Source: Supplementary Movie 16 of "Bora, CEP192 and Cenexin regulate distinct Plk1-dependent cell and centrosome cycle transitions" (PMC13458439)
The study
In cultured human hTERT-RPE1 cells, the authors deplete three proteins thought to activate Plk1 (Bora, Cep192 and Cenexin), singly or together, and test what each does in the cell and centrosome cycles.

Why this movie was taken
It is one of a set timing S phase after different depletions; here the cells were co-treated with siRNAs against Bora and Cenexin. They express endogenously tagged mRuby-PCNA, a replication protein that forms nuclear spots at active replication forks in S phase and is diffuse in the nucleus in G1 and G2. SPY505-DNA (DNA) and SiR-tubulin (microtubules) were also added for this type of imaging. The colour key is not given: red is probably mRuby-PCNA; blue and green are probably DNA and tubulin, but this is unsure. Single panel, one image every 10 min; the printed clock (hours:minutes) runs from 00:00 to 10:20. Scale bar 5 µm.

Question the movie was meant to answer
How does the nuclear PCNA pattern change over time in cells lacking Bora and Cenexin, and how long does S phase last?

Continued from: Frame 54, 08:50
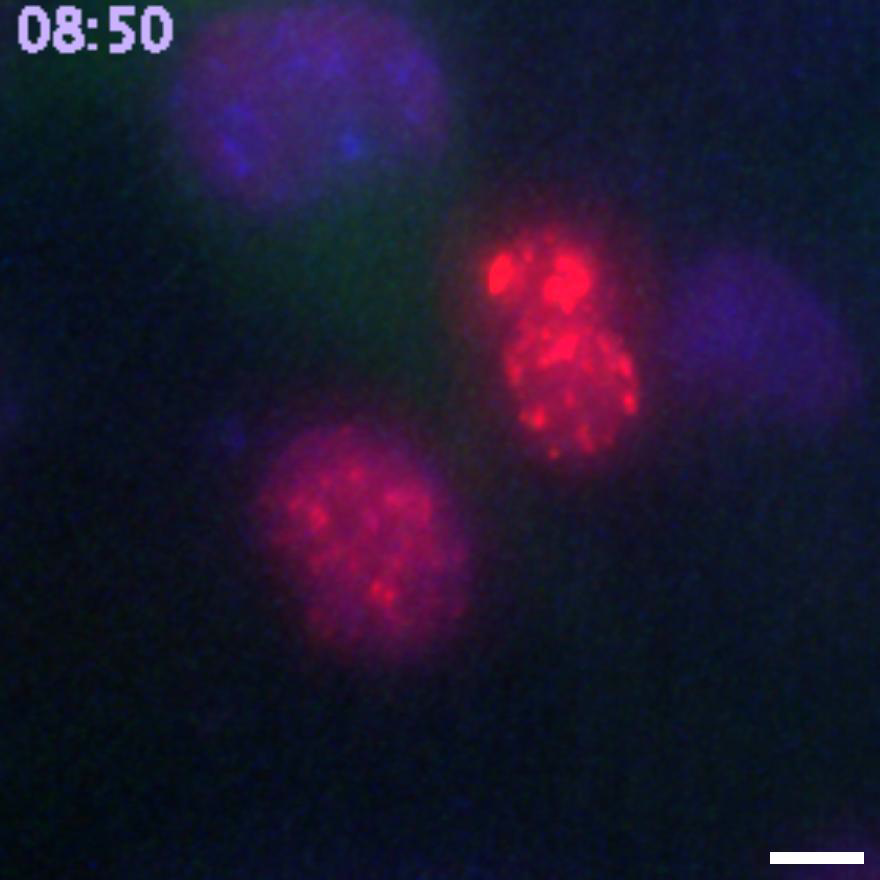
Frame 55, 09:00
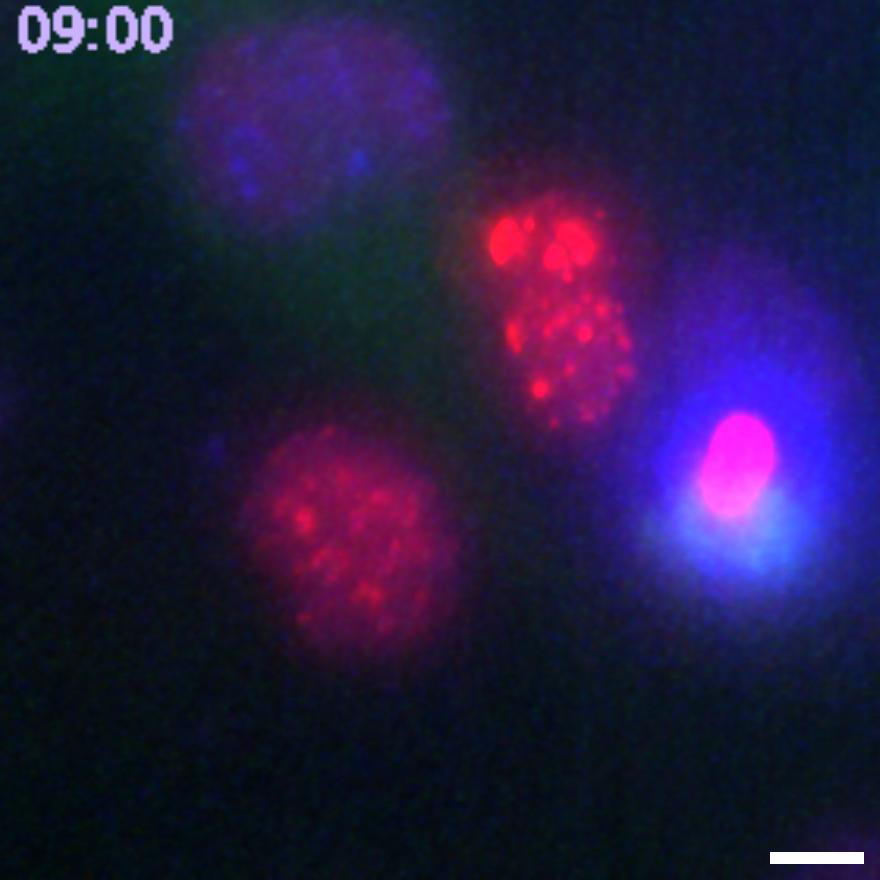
The elongated nucleus remains in late S phase, extending its distinct replication pattern to at least 4 h 10 min. Its two large PCNA domains persist, one now resolving into adjoining lobes. In the other half, the cluster near the waist breaks into small points and the far rim weakens while one focus near the opposite rim rounds up, so forks are probably finishing some heterochromatin blocks while working in others. The broad nucleus also stays in S phase: its tight pair of foci loosens, and smaller foci remain scattered.

Beside them, a compact body about 4 by 6 µm, intense in the PCNA and probable DNA channels, appears within 10 minutes in a diffuse halo, partly over the neighbour's nucleus. It is probably a dying or dead cell with shrunken chromatin, either that neighbour collapsing or a loose cell drifting in; a faint nuclear haze beside it slightly favours the latter. Mitosis is less likely, since PCNA normally leaves condensed chromosomes. A single image cannot link this to the depletion.

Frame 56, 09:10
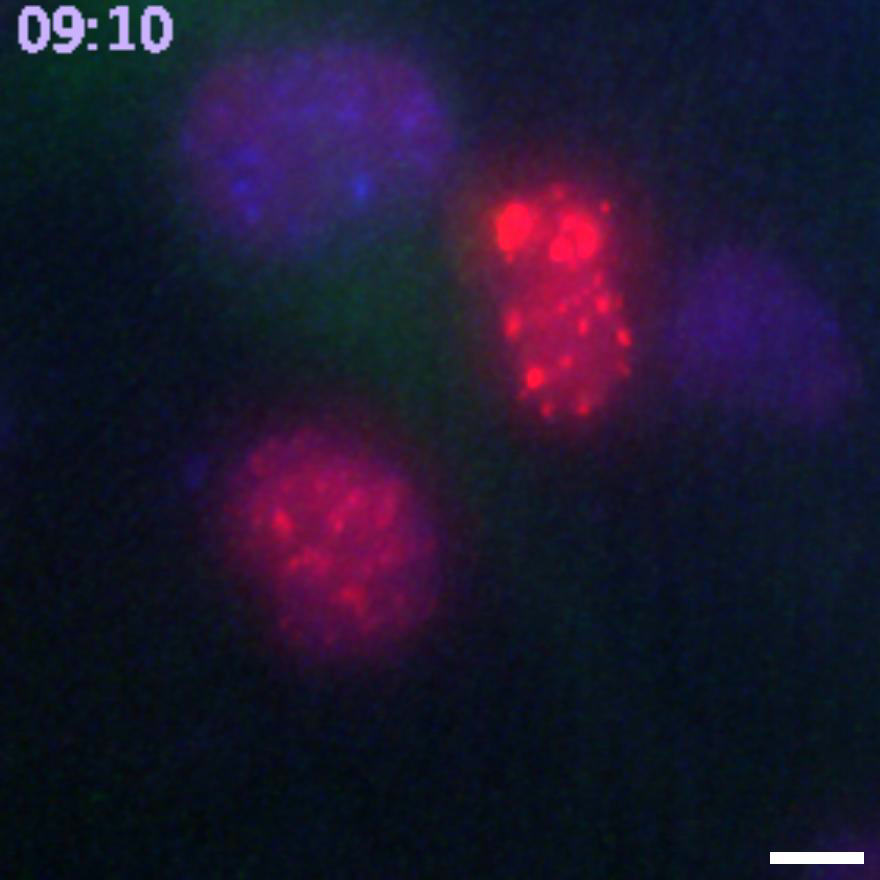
The elongated nucleus is still finishing late S phase, with its distinct PCNA pattern now lasting at least 4 h 20 min. Its two large domains persist, one still lobed. In the other half, forks now sit mostly in small foci strung along the rim while the interior between them turns more diffuse, so the larger blocks there have probably finished and scattered patches of peripheral heterochromatin remain. Sharper focus may add some of these points. The waist also fills out, which again suits passive reshaping rather than division.

The broad nucleus keeps its scattered, moderately coarse foci, including the tight cluster near the former notch, and migrates about 1 µm away from its neighbour, so it remains in S phase.

The compact, condensed body is gone, and the neighbour's nucleus lies intact beneath where it had been, with smooth, diffuse PCNA. The body was therefore most likely a loose dead cell or fragment drifting past, not that neighbour collapsing, and it says nothing about the depletion in these cells.

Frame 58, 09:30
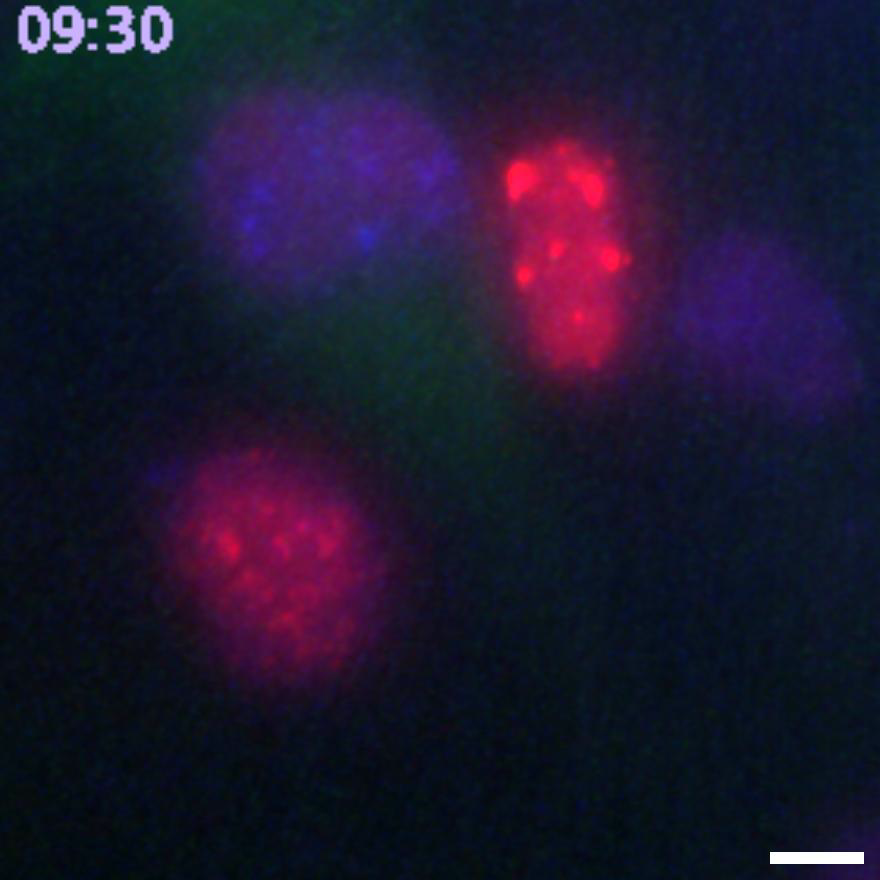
The elongated nucleus is probably nearing the end of S phase, as its forks finish most of the remaining heterochromatin. Its lobed PCNA domain shrinks by 09:20 and the other large domain by 09:30, while most small rim foci disappear, leaving about six clear sites. One focus beside the waist enlarges at 09:20 and persists, so some late blocks are still being copied. PCNA between the sites now looks brighter and smoother, as expected if clamps are unloaded from finished DNA and rejoin the diffuse pool. Softer focus could hide small points, but it would not easily shrink the large domains while leaving others compact. The distinct pattern has lasted at least 4 h 40 min.

The broad nucleus remains in S phase, with weaker, scattered foci; its tight cluster near the former notch fades, through completed replication or softer focus. The two cells migrate roughly 2.5–3 µm in different directions, widening the gap between them.

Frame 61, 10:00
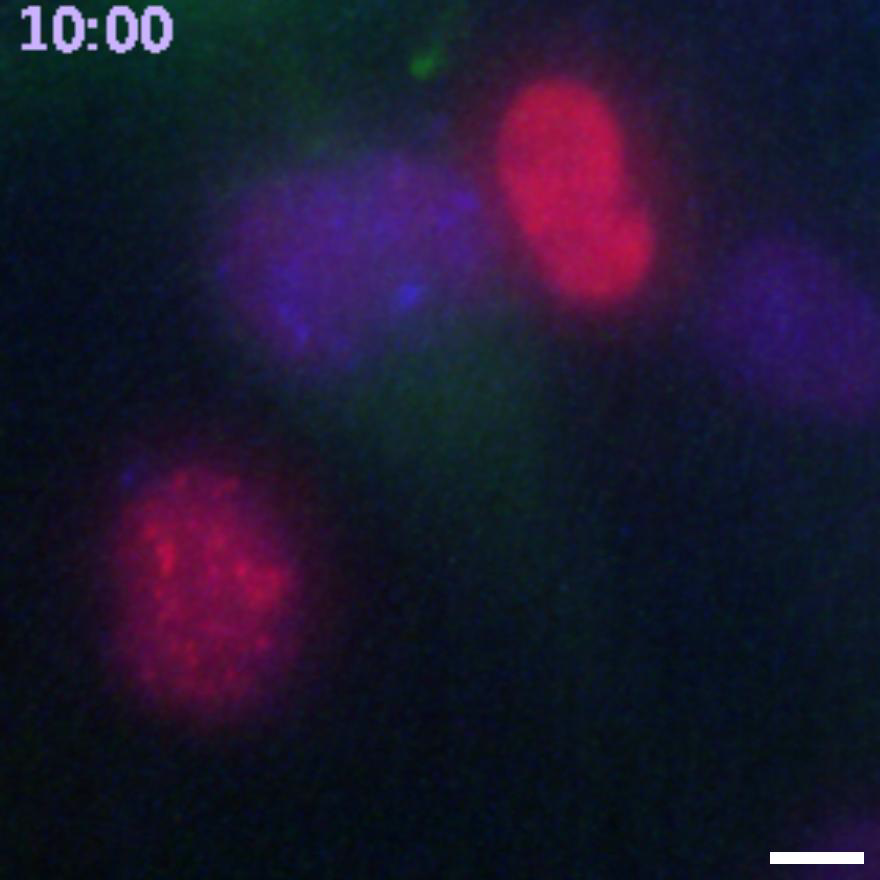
The elongated nucleus finishes DNA replication and passes from S phase into G2. Its last heterochromatin blocks finish at different times: by 09:40 the two large PCNA domains shrink and the waist focus that had grown at 09:20 almost disappears, while the focus on the opposite side of the waist enlarges to nearly 2 µm. By 09:50 one compact focus and a faint rim spot remain, and by 10:00 PCNA is smooth throughout, as expected once clamps are unloaded and rejoin the diffuse pool. The nuclear edge is still sharp, so defocus is an unlikely cause. The coarse-focus phase therefore lasted about 5 h, from 04:50 to 09:50. Total S phase was probably longer: about 6.5 h if the grain from 03:10 was early replication, and 10 h or more if the PCNA rise already under way in the first hour marked S-phase entry. No chromosomes condense, so mitosis has not begun.

The broad nucleus, still in S phase, keeps many small foci, some at its rim, and migrates about 4 µm away. A two-hour lag would predict large domains by now, so the true lag is probably longer, or its late pattern differs.

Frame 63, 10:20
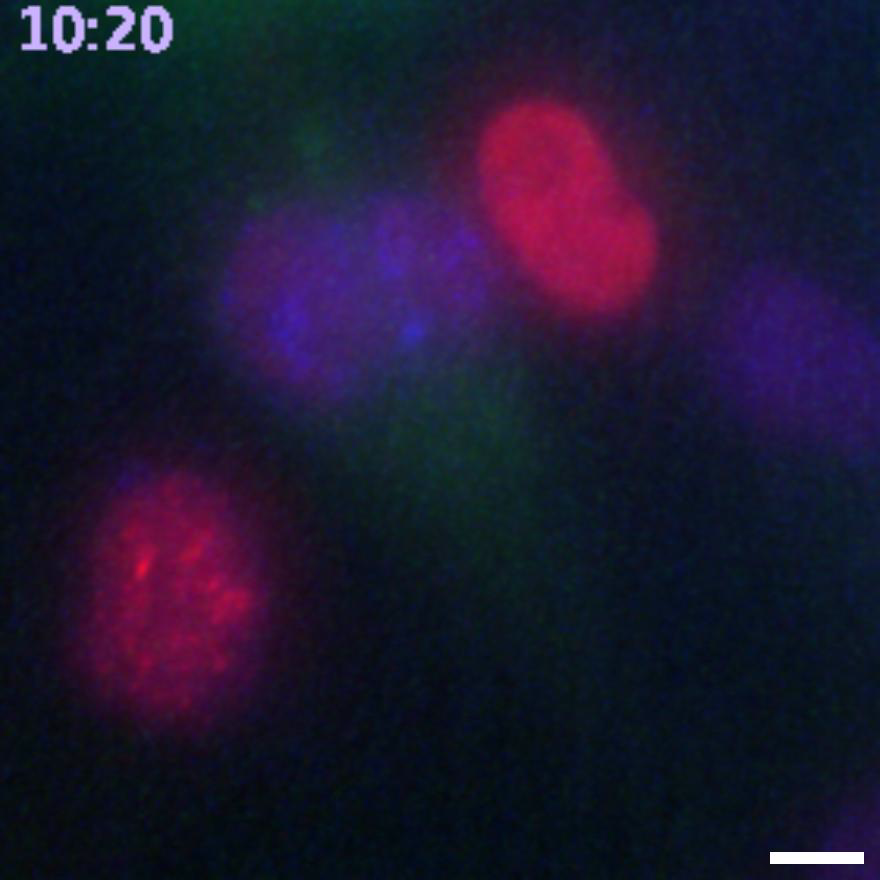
The elongated nucleus stays in G2: PCNA remains smooth in three successive images from 10:00 to 10:20, with no foci returning and the nuclear edge still sharp. That confirms that its clamps have been unloaded, so S phase ended at about 09:50 to 10:00. With the foci gone, a round PCNA-poor area about 2 µm across becomes visible at 10:10 to 10:20 in the half that held the two large domains. It is probably a nucleolus, which makes perinucleolar heterochromatin a plausible identity for the interior domain, though none is marked. Its chromosomes remain uncondensed, so mitosis has not begun.

The broad nucleus is still replicating as the movie ends. One compact PCNA focus stands out more strongly by 10:20, the cluster facing its neighbours persists, and finer foci remain elsewhere, probably as forks gather in later-replicating domains. Its distinct foci have lasted at least 3 h 20 min, from about 07:00, but its full S phase is not captured. It migrates about 1.5 µm further away.

If the siRNAs worked, a cell lacking Bora and Cenexin can complete S phase, with a coarse-focus stage of about 5 h. Its uncertain start, and the absence of a control here, mean this movie alone cannot show whether S phase is altered.

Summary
In S phase, PCNA clamps are loaded where forks copy DNA, so their pattern follows which chromatin is replicating; unloading returns PCNA to the diffuse nuclear pool. At 00:00 both nuclei held diffuse PCNA, but its level was already rising by 01:20 and climbed steadily, so both cells were probably at the G1/S boundary or in early S phase with unresolved foci. The elongated nucleus became faintly grained from about 03:10, then formed distinct, often peripheral foci from 04:50 to 05:20. From 06:40 its forks gathered in a few large domains, probably late-replicating heterochromatin, which dominated from 08:00 to 09:10 beside smaller rim foci. These shrank from 09:20, the last were disappearing at 09:50, and PCNA was smooth from 10:00 to 10:20, marking G2. The broad nucleus followed later, with weak grain from about 04:00 and distinct foci from about 07:00, and was still replicating at 10:20. Both cells migrated and reshaped their nuclei throughout, and neither condensed its chromosomes.

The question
The movie answers this partly. If the siRNAs worked, a cell lacking Bora and Cenexin runs through a recognisable sequence: diffuse PCNA (00:00), scattered foci (05:20), large domains (08:00, 09:10), then smooth PCNA (10:00 to 10:20). The end of S phase, at 09:50 to 10:00, is clear in the elongated nucleus. Its start is not: distinct foci give about 5 h as a minimum, the grain from 03:10 suggests about 6.5 h, and the early PCNA rise suggests 10 h or more. The broad nucleus gives only a lower limit, 3 h 20 min of distinct foci. In the companion control-siRNA movie, one cell already has faint foci in its first images, passes through large domains and becomes smooth by 04:30. The focus stage here is thus of similar length, and any lengthening would lie mainly in the early, fine-grained stage. With one completed S phase per movie, and the control's start not captured, this comparison cannot show whether the depletion changes S phase.

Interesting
First, both cells accumulate PCNA during the movie. In the elongated nucleus the diffuse level reaches about 1.7 times its 00:00 value by 06:10 and remains about 1.8 times it in G2; the broad one gains about half. Other RPE1 cells with tagged PCNA show this rise from S-phase onset [PMC5464964]. I am fairly sure of the rise, since it starts before any foci form and nearby low-PCNA nuclei do not share it, but less sure that it times S-phase entry here. A cyclin A2 or geminin reporter in the same cells would test it.

Second, the two nuclei organise late replication differently: the elongated one builds two large, lobed domains, whereas the broad one keeps smaller foci. The control-siRNA cell also builds large domains, so they need not come from the depletion. They could be perinucleolar heterochromatin, which a round PCNA-poor area seen nearby at 10:20 would fit, or, for one of them, the inactive X, which replicates rapidly and uniformly late in S phase [PMC10442229]. The broad nucleus may simply not have reached that stage. A nucleolar marker, Xist RNA labelling and longer imaging would tell.

Third, two neighbouring nuclei show little PCNA relative to the probable DNA dye (09:10, 10:20). They may be quiescent or in early G1, since RPE1 cells lose mRuby-PCNA when they leave the cell cycle [PMC5464964], but dye uptake or focus could contribute. This is a guess; Ki-67 and p21 staining, or a CDK2 reporter, would test it.

